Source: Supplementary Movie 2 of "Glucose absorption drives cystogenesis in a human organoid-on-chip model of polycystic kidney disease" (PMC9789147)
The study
The authors grow kidney organoids from human pluripotent stem cells with both copies of a polycystic kidney disease (PKD) gene disrupted, place them in microfluidic channels, and test how fluid flow and exposure to culture medium affect the organoids and their cysts.

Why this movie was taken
It shows one of three conditions being compared (flow, diffusive static, non-diffusive static). Here a PKD2-/- organoid from WTC11 iPS cells sits in a Matrigel- or Geltrex-coated channel in the 'non-diffusive static' condition: the pump is off and the organoid has only the medium in the channel, about 200 µL, without exchange with the syringe. Single-panel phase contrast, no fluorescent marker. PKD organoids can have cysts attached to a non-cystic compartment, which is more cell-dense; nothing in the frames is labelled. The printed clock runs from 0 to 12 h; 145 frames, about 5 min apart. Scale bar 200 µm.

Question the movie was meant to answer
What happens to the size and shape of the organoid and any cysts over 12 h in this condition?

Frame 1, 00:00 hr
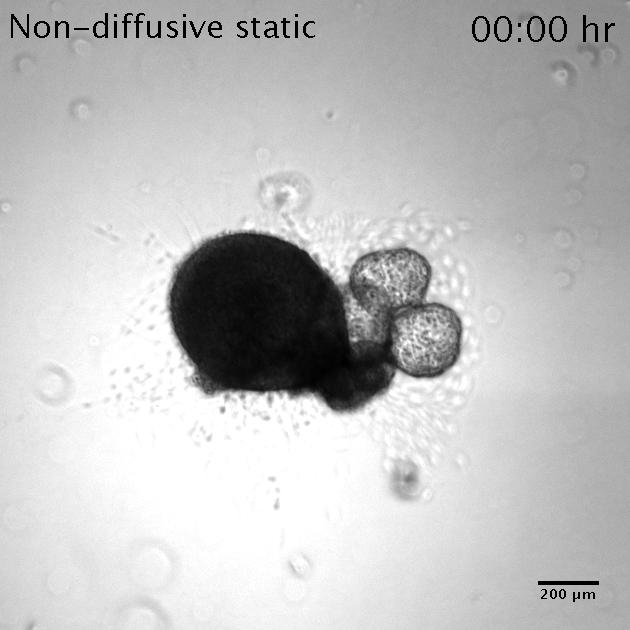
This PKD2-/- kidney organoid has already partitioned itself into a cell-dense body and fluid-filled cysts. The body, roughly 550 µm across, stops nearly all transmitted light, as expected of thickly packed tubules and stroma. At one end, beyond a smaller dense lobe, two rounded cysts about 230-260 µm wide let light through, with a third translucent compartment partly hidden between them and the body. Their smooth, convex outlines suggest walls held taut by luminal fluid, and their mottled texture is probably the thin epithelium seen face-on. Flattened cells have crawled out around the organoid, so it is anchored to the coated channel floor.

In kidney tubules, epithelial cells move solutes across their membranes and water follows; polycystin-2, the cation channel encoded by PKD2, normally helps keep tubule diameter in check. Without it, tubules balloon. A cyst's volume then depends on the balance of fluid entering and leaving its lumen, and on wall growth and stretch.

Here the pump is off and about 200 µL of medium must supply everything, including glucose, a solute the epithelium could carry inward. The test is whether the cysts swell, hold or shrink without flow or replenishment. One frame cannot show which way net fluid transport runs.

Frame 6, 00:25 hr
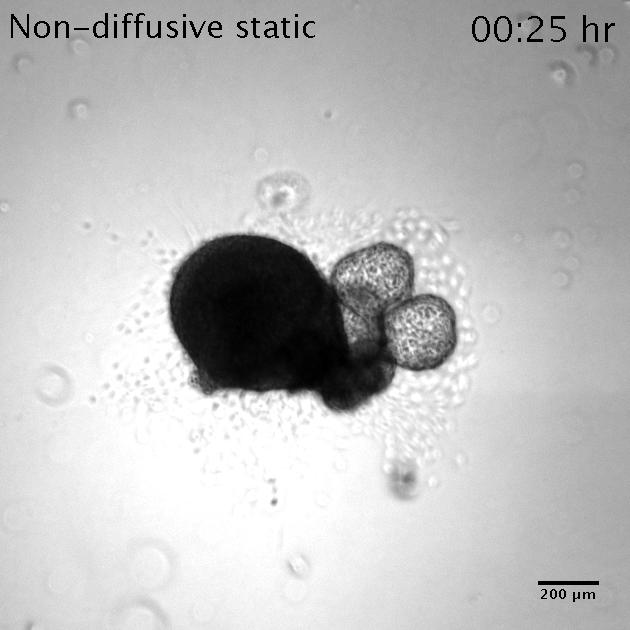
The cysts have swung in toward the dense body without measurably changing size, so this is repositioning rather than swelling or emptying. The upper cyst travels about 50 µm and its neighbour about half as far, while the body and smaller dense lobe stay nearly in place. The upper cyst now abuts the body and covers more of the third compartment. Both cysts remain about 230-270 µm across and stay rounded, with no sign of wall slackening.

Most of the shift comes in the first 10 minutes and then slows. That course suits passive relaxation: the cysts are probably held mainly by flexible tissue near the lobe, and settle after handling or the last fluid motion in the channel. Contraction of the connecting tissue could also pull them in, and these frames cannot separate the two.

Any net fluid transport across the cyst epithelium is too small to see yet, and partial overlap and slight tilting would hide small volume changes.

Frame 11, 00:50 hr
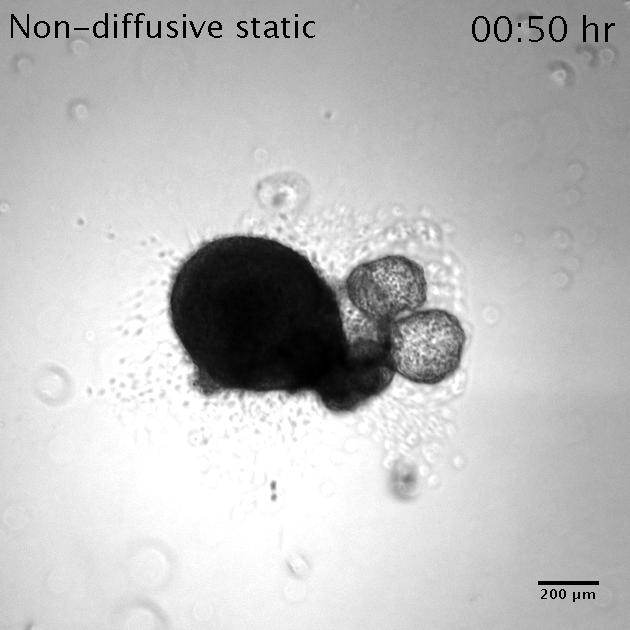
The two cysts have reversed course and are pivoting as a pair away from the dense body, while showing no clear net gain or loss of fluid. Each moves about 55 µm in 25 minutes, at a fairly steady pace, opening a gap beside the body and uncovering more of the third compartment. The body, dense lobe and surrounding outgrowth scarcely shift, so the motion probably hinges on the tissue near the lobe.

This reversal weakens my earlier reading of simple passive settling. Changing tension in the connecting tissue, pushing from the hidden compartment as it changes shape, or slow residual movement of medium could each carry the cysts.

The lower cyst keeps its diameter of about 240 µm. The upper one looks slightly narrower and more angular, and fine lines cross the lower cyst's wall. These could be early slackening, but a turning, non-spherical cyst would look much the same, so net fluid loss is not established.

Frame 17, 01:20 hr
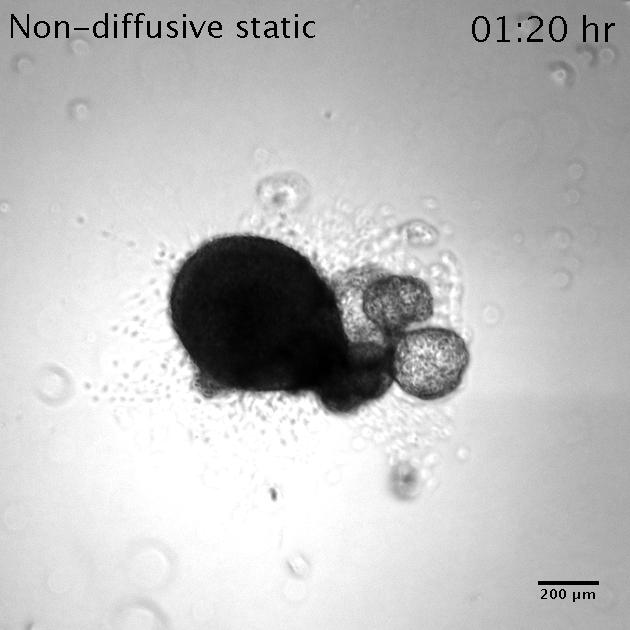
The upper cyst is now probably losing luminal fluid, while its neighbour holds its volume. Its outline shrinks from about 260 by 210 µm to 235 by 185 µm, roughly a fifth less projected area. A dent deepens in its side from about 01:00 and its wall turns denser and more opaque, as expected when an epithelium no longer held taut folds and thickens. This strengthens the earlier hint of slackening, although a two-lobed cyst turning edge-on could mimic part of it.

The lower cyst stays round at about 245 µm, so the two epithelia are not behaving alike even though they share the same medium. Fluid might be reabsorbed across the upper wall, leak through a weak spot, or drain into a connected lumen. The third compartment shows more of itself, but the cyst has moved off it, so filling cannot be claimed.

Both cysts keep pivoting in the same direction, by about 55-65 µm, around the nearly fixed lobe. Such sustained motion makes pull or push from the connecting tissue more plausible than residual flow.

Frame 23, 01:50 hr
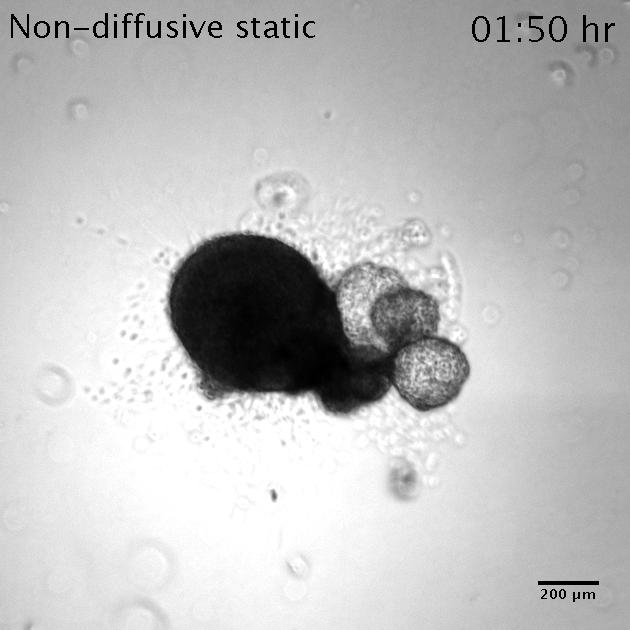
The upper cyst's apparent fluid loss has paused, and the cyst group is mainly continuing to pivot. Its outline stays close to 225-230 by 180-185 µm. A crease crosses it near 01:30, but it then presents a smoother, rounder face. That weakens my earlier reading: turning of a two-lobed cyst may account for more of the dent and lost area than I allowed, although its still-opaque wall fits a thicker or folded epithelium.

The lower cyst remains taut at about 245 µm, so its epithelium shows no measurable net secretion or absorption.

The upper cyst moves about 45 µm and its neighbour about 30 µm, while the lobe stays put. The upper cyst tapers toward the lobe, which supports a flexible tissue attachment there.

The third compartment now shows a clear, rounded outline beside the body. It may be inflating and nudging the others aside, but its edge advances only some 10-15 µm, and uncovering or a focus change could explain that.

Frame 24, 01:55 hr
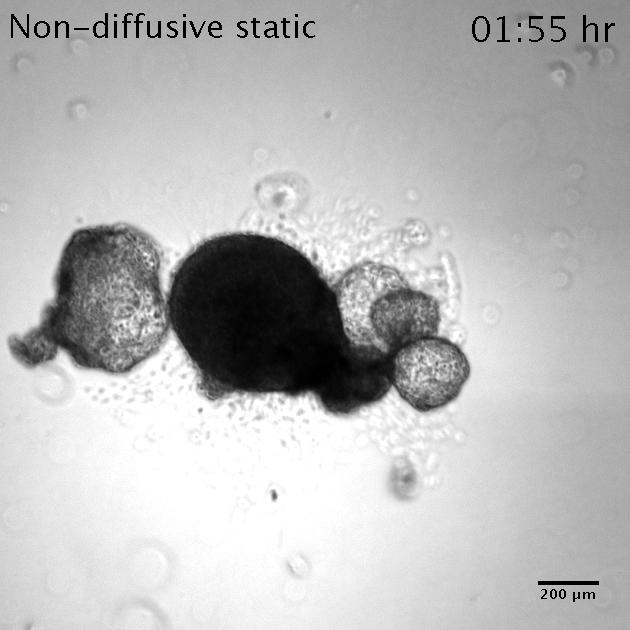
A large cystic structure has arrived beside the dense body, on the side away from the known cysts; it did not grow there. It is about 370 by 480 µm, with a denser stalk-like tag at its far end, and was absent five minutes earlier. Filling it in place would take roughly 30-40 nL, far beyond what an epithelium could plausibly secrete in that time. It is probably a loose cyst or cystic organoid fragment that drifted in, its tag perhaps a torn attachment. A tethered cyst swinging out from above or below the opaque body is also possible.

Its angular, creased outline and opaque margins suggest a wall that is not fully taut, though its earlier volume is unknown.

The body, its outgrowth and the original cysts barely change, so this is not organoid expansion. If it drifted in, the medium still moves with the pump off, so I discounted residual flow too readily as a cause of the cysts' pivoting.

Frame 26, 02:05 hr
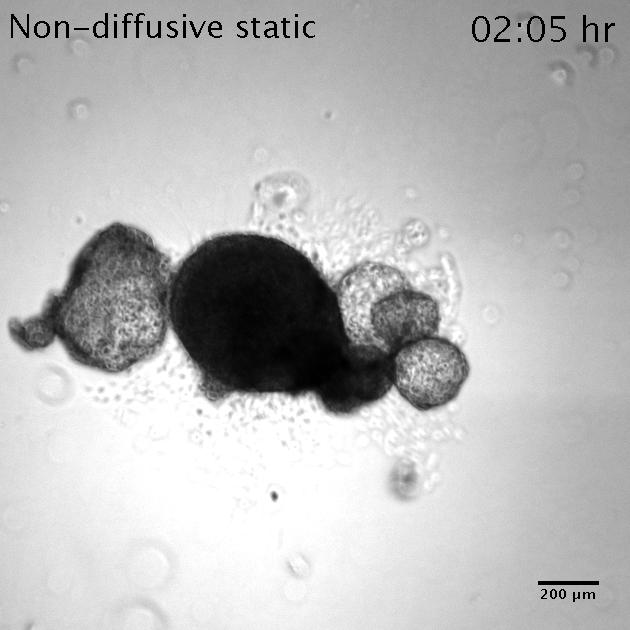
The newly arrived cyst stays against the dense body but turns and changes outline, with no measurable swelling. Its stalk-like tag rises by about 40-50 µm, its far shoulder recedes, and its blocky top becomes a tapered peak leaning toward the body. These shifts share one sense of rotation, so an irregular, partly slack sac is probably rolling against the body. The long dimension stays near 490 µm; the lost shoulder reduces projected area slightly, but turning explains that more easily than fluid crossing the epithelium within 10 minutes. Wall buckling could contribute.

The cyst has not drifted off, so it may be lodged, sticking to the body, or held by an unseen tether; contact alone does not show attachment.

The original cysts have nearly stopped pivoting. The lower one remains about 245 µm across, while a crease returns in the upper one without clear further shrinkage. Since the newcomer turns while they hold still, movement of medium, if present, is not carrying everything equally.

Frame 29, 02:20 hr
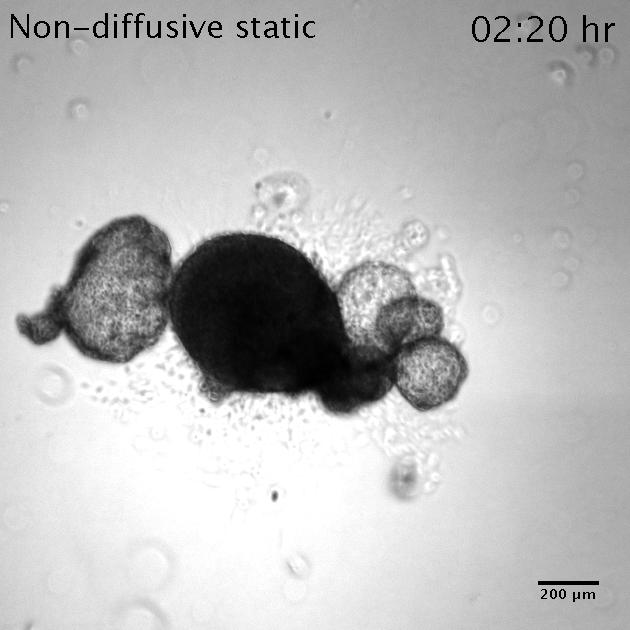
The slack newcomer cyst keeps rolling against the dense body, but its turning is slowing as it settles into contact. Its peak leans another 70-80 µm toward the body, mostly in the first 5-10 minutes, and its stalk-like tag shifts only about 25-30 µm before almost stopping. A notch forms where the wall meets the body, as expected if an underfilled epithelial sac folds against a stiffer mass. The long dimension stays near 485 µm, and the slight narrowing could come from rolling, so net fluid loss is not shown. Staying pressed there favors lodging, sticking or a tether over free drift, but does not prove adhesion.

In the upper original cyst, the crease now separates a larger lobe from a small rounded one at similar overall size, which supports a folded, two-lobed sac rather than renewed emptying. The lower cyst remains near 240 µm. The third compartment's visible edge reaches about 25 µm farther outward; slow filling is possible, but the upper cyst has also moved aside, uncovering it.

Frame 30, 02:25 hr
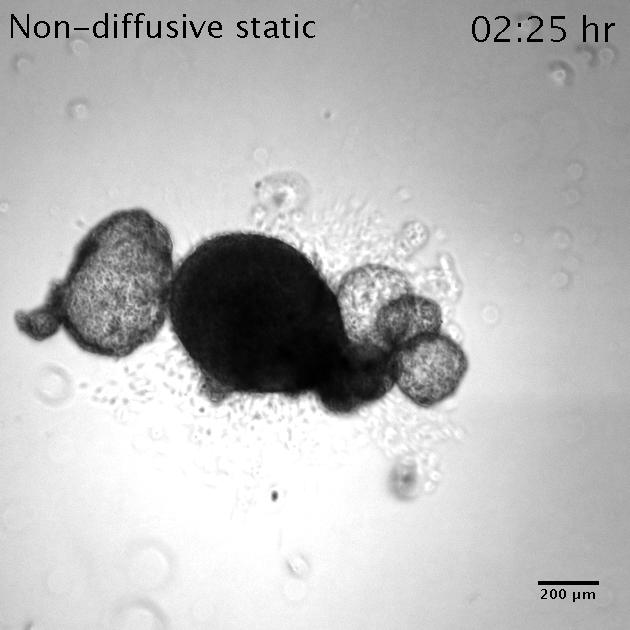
The newcomer cyst is sliding along the dense body with little change in volume. Its top and bottom edges both move about 20-25 µm in the same direction, so it stays near 485 µm long, while its stalk-like tag follows by only about 10-15 µm. That mix of sliding and slight rotation suggests the contact is not yet a firm adhesion, although a flexible tether could allow it. A thin, translucent fold along the shoulder facing the body still fits a slack epithelial wall.

On the other side of the stationary body, the lower original cyst shifts about 15 µm in the same direction, keeping its diameter near 240 µm. Weak movement of medium could push both, but independent shifts are equally possible.

The third compartment's visible edge retreats by about 12-18 µm, undoing much of its recent advance. This weakens my suggestion of slow filling: tilting or repositioning explains a reversible edge better than steady secretion. Net fluid transport remains unresolved in all the cysts.

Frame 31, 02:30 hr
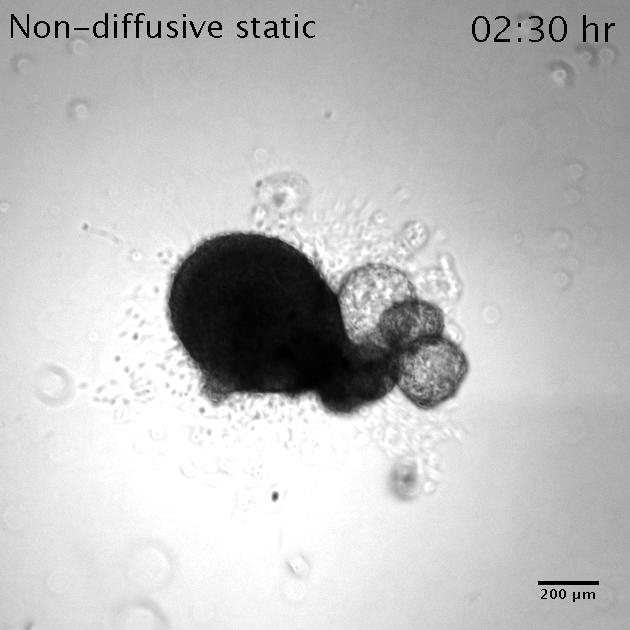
The large newcomer cyst has gone within five minutes, most simply because it was a loose cyst or fragment that medium movement carried off. No collapsed wall, torn stalk or debris remains, which argues against rupture, and an epithelium could not absorb that much fluid so quickly. The dense body keeps its outline, and the outgrown cells beside it are still spread where the newcomer sat. My earlier suggestion of lodging or sticking now looks wrong, at least as a lasting hold. A tethered cyst swinging back out of sight over or under the opaque body remains possible, but less likely.

"Static" here therefore probably means no pumped flow rather than motionless fluid.

The upper original cyst shifts about 15-20 µm and the lower about 12 µm in the same direction, uncovering more of the third compartment, so its larger visible area is not evidence of filling. The lower cyst stays near 235-240 µm but looks more angular; tilting or slight slackening could explain this, without demonstrable fluid loss.

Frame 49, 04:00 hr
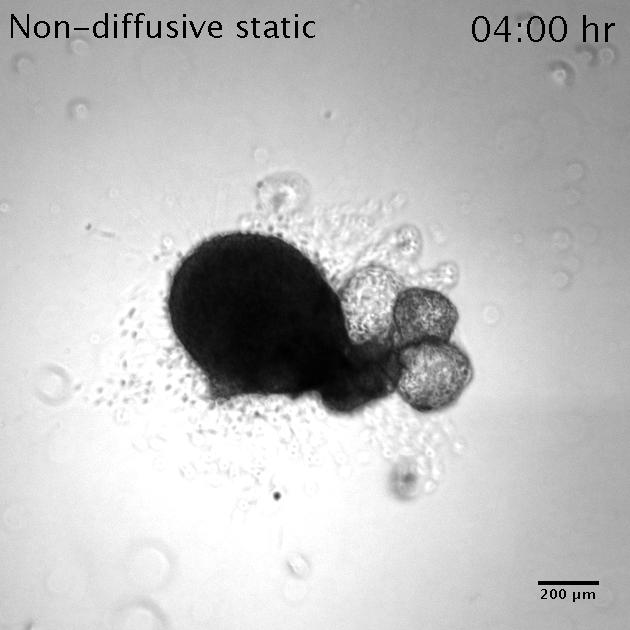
The cyst group swings and turns on its flexible base, changing which faces show, with no clear net fluid gain or loss. From 02:30 to 04:00 the upper cyst travels about 55-60 µm outward and up along the third compartment, mostly after 03:15. It turns from a creased, partly hidden sac into a compact one about 210 by 185 µm; its width is unchanged, so the larger visible face is rotation, not secretion. The lower cyst is now about 250 by 240 µm, a widening too slight to separate from turning.

The third compartment held about 245-255 µm across until roughly 03:15. At 03:20 its outer edge steps back some 25 µm just as the upper cyst swings, leaving only about 200-220 µm of width in view by 04:00, while its top retreats barely 10 µm. The upper cyst has risen over part of its widest flank, so overlap explains some of this loss. The part of the edge still exposed also retreats, so it has probably tilted or been pulled by its neighbours; a leak or slackening wall is possible but not needed. The retreat still gives no support to my filling idea.

Near the third compartment, outgrown tissue gathers from a long arc into rounded clumps joined by strands, suggesting active cell remodelling. The dense body holds its size, and the newcomer is not seen again.

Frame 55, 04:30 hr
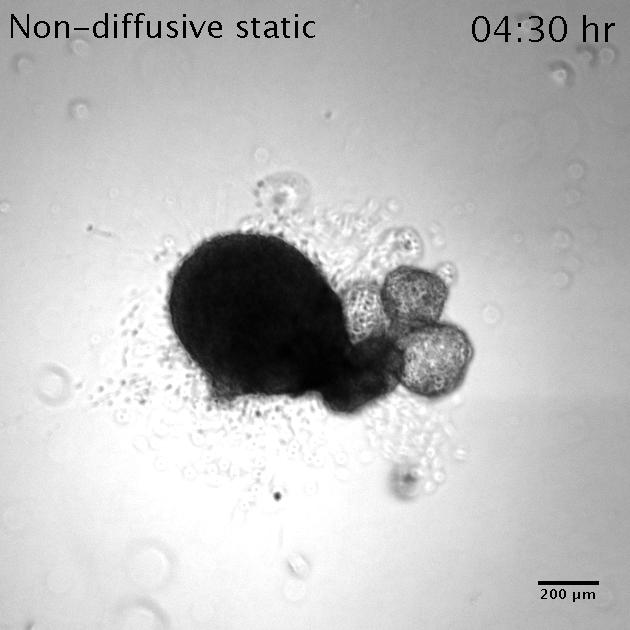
The cyst group creeps and then jumps, so the organoid is responding to a sudden mechanical shift rather than steady fluid transport. By about 04:15 the upper cyst drifts some 25-30 µm up along the third compartment and its neighbour about 15 µm, and both then almost stop. Between 04:25 and 04:30 the upper cyst leaps about 55-60 µm further toward the third compartment and the lower about 35-40 µm in roughly the same direction, while the dense body and small lobe stay anchored. A pulse of medium or release of strained connecting tissue could swing both cysts on that flexible base.

The third compartment's exposed top drops about 20 µm during the creep and another 30-35 µm in the jump. The upper cyst covers part of its side, but the uncovered top also retreats in step with its neighbours, so it has probably tilted or been squeezed; a sudden leak is possible.

Both outer cysts keep similar dimensions, about 215 by 190 µm and 250 µm across, with slight widening explainable by turning. Net secretion or absorption remains unproven.

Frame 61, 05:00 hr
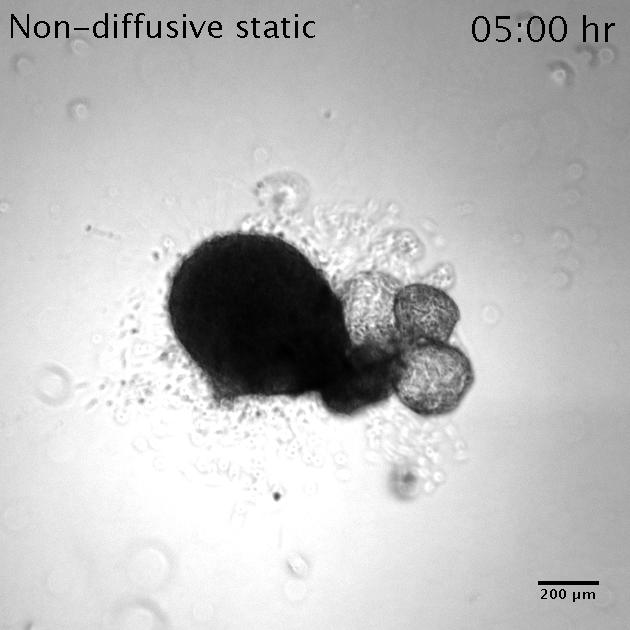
The cyst group swings back on its flexible base, undoing the 04:30 jump and going slightly past its earlier position, without clear net fluid gain or loss. The upper cyst moves about 75 µm and its neighbour about 55-60 µm toward the dense lobe's side, while the body and lobe stay anchored. The return is uneven: a brief backward shift of about 15-20 µm at 04:50 interrupts it. Such a reversal, shared by both cysts, fits tugging by elastic tissue or weak pulses of medium better than steady growth.

The third compartment's top recovers about 30 µm as the cysts swing away, and dips again with the 04:50 reversal. This coupling suggests its epithelium tilts or deforms with its neighbours, so a sudden leak at 04:30 now looks unlikely.

The upper cyst stays about 215 by 190 µm, with a dense, angular wall that may be slack or folded. The lower remains about 250-260 µm across, its slight widening within what turning could explain.

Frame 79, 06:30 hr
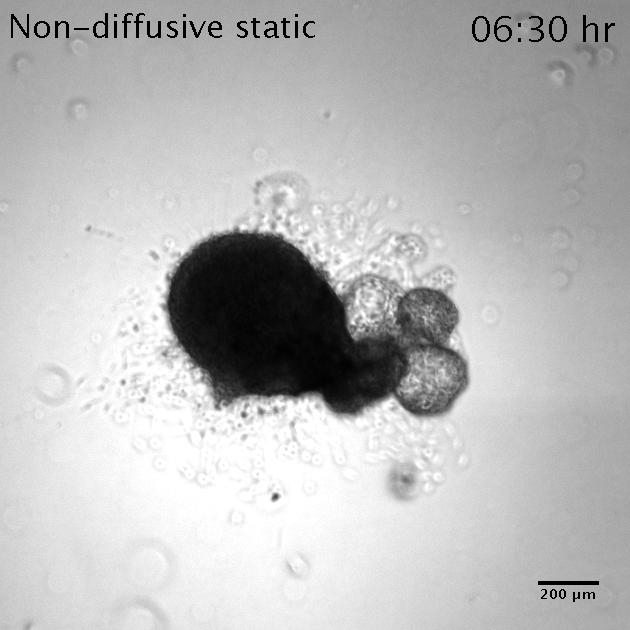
The cyst group jumps again at 05:50 and then swings back, so sudden movement on the flexible base continues, with no demonstrable fluid loss. In five minutes the upper cyst moves about 55-60 µm and its neighbour about 40-45 µm toward the third compartment, while the body and lobe stay anchored. The step matches the 04:30 jump in direction and size, and most of it is reversed by 06:30. The third compartment's top dips about 40 µm with the jump and recovers as the cysts return, which supports passive tilting or squeezing by its neighbours. Release of strained tissue or a pulse of medium would fit; epithelial transport is far too slow.

The lower cyst's visible outline goes from about 260 by 250 µm to 245 by 235 µm and looks more faceted. The dense lobe now overlaps its base, and the curve of its exposed rim is essentially unchanged, so slight slackening is possible but deflation is not shown. The upper cyst narrows from about 215 by 190 to 200 by 185 µm, within what turning could explain.

That lobe bulges toward the cysts and covers more tissue at their base, including the foot of the third compartment, perhaps by rotating, spreading or contracting. The dense body keeps its size, so there is no general shrinkage.

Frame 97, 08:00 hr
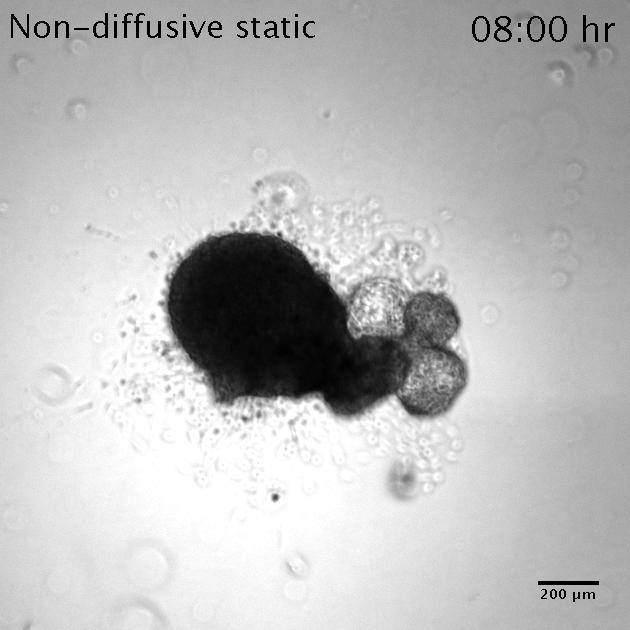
The cysts keep rocking on their base and gain no fluid over these 90 minutes. Both swing about 25-30 µm toward the third compartment by 06:45 and return by about 07:15, with a smaller in-and-out shift near 07:40. The upper cyst stays near 200 µm wide until about 07:50, then narrows to about 180 µm within 10 minutes as the group shifts again. That is too abrupt for an epithelium to absorb the fluid, so a lopsided sac turning is the likelier cause; a leak is possible. Its wall remains dense, as it has been since about 01:20.

The lower cyst remains about 235-245 µm across, so its epithelium again shows no net loss. The third compartment looks rounder, with a clear centre, as its neighbours move off it, without demonstrable filling.

Some outgrown cells below the cysts now appear rounder, in a sheet that still mixes round and elongated cells. They may be retracting, perhaps from stress in the unreplenished medium, but the change is slight. The dense body keeps its size.

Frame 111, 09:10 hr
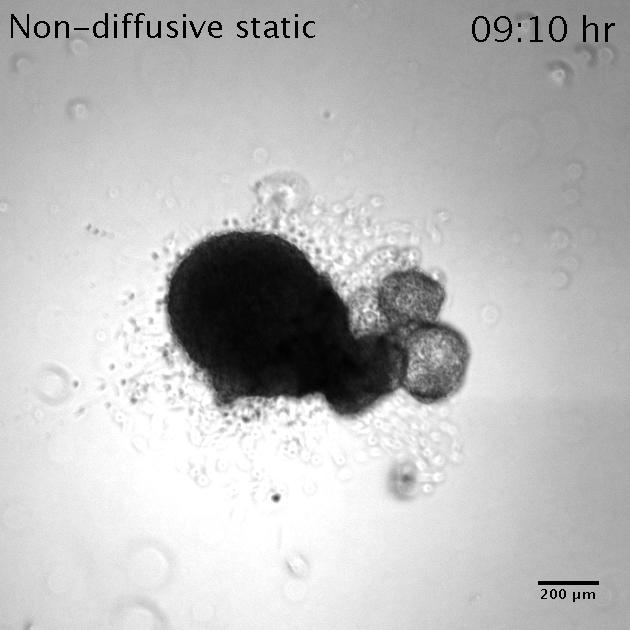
The cyst group turns slowly for an hour and then swings abruptly, with no clear net gain or loss of fluid. From 08:00 to 09:00 the upper cyst creeps over the third compartment and widens from about 180 to 210 µm. Between 09:00 and 09:10 it jumps about 70 µm further that way, and the lower cyst about 50 µm, while the body and lobe stay anchored. This resembles the 04:30 and 05:50 jumps, so the flexible base again probably gave way to tension or a pulse of medium.

The upper cyst's regained width supports my 08:00 reading that its narrowing was an irregular sac turning. Swelling is possible, but its height barely changes. The lower cyst's long axis reaches about 260 µm only as it swings, so rotation fits better than secretion. The third compartment is mostly covered, its top dipping 25-30 µm, as expected if it tilts or is pressed.

Some outgrown cells below the cysts look elongated again, which weakens my suggestion of stress-driven retraction.

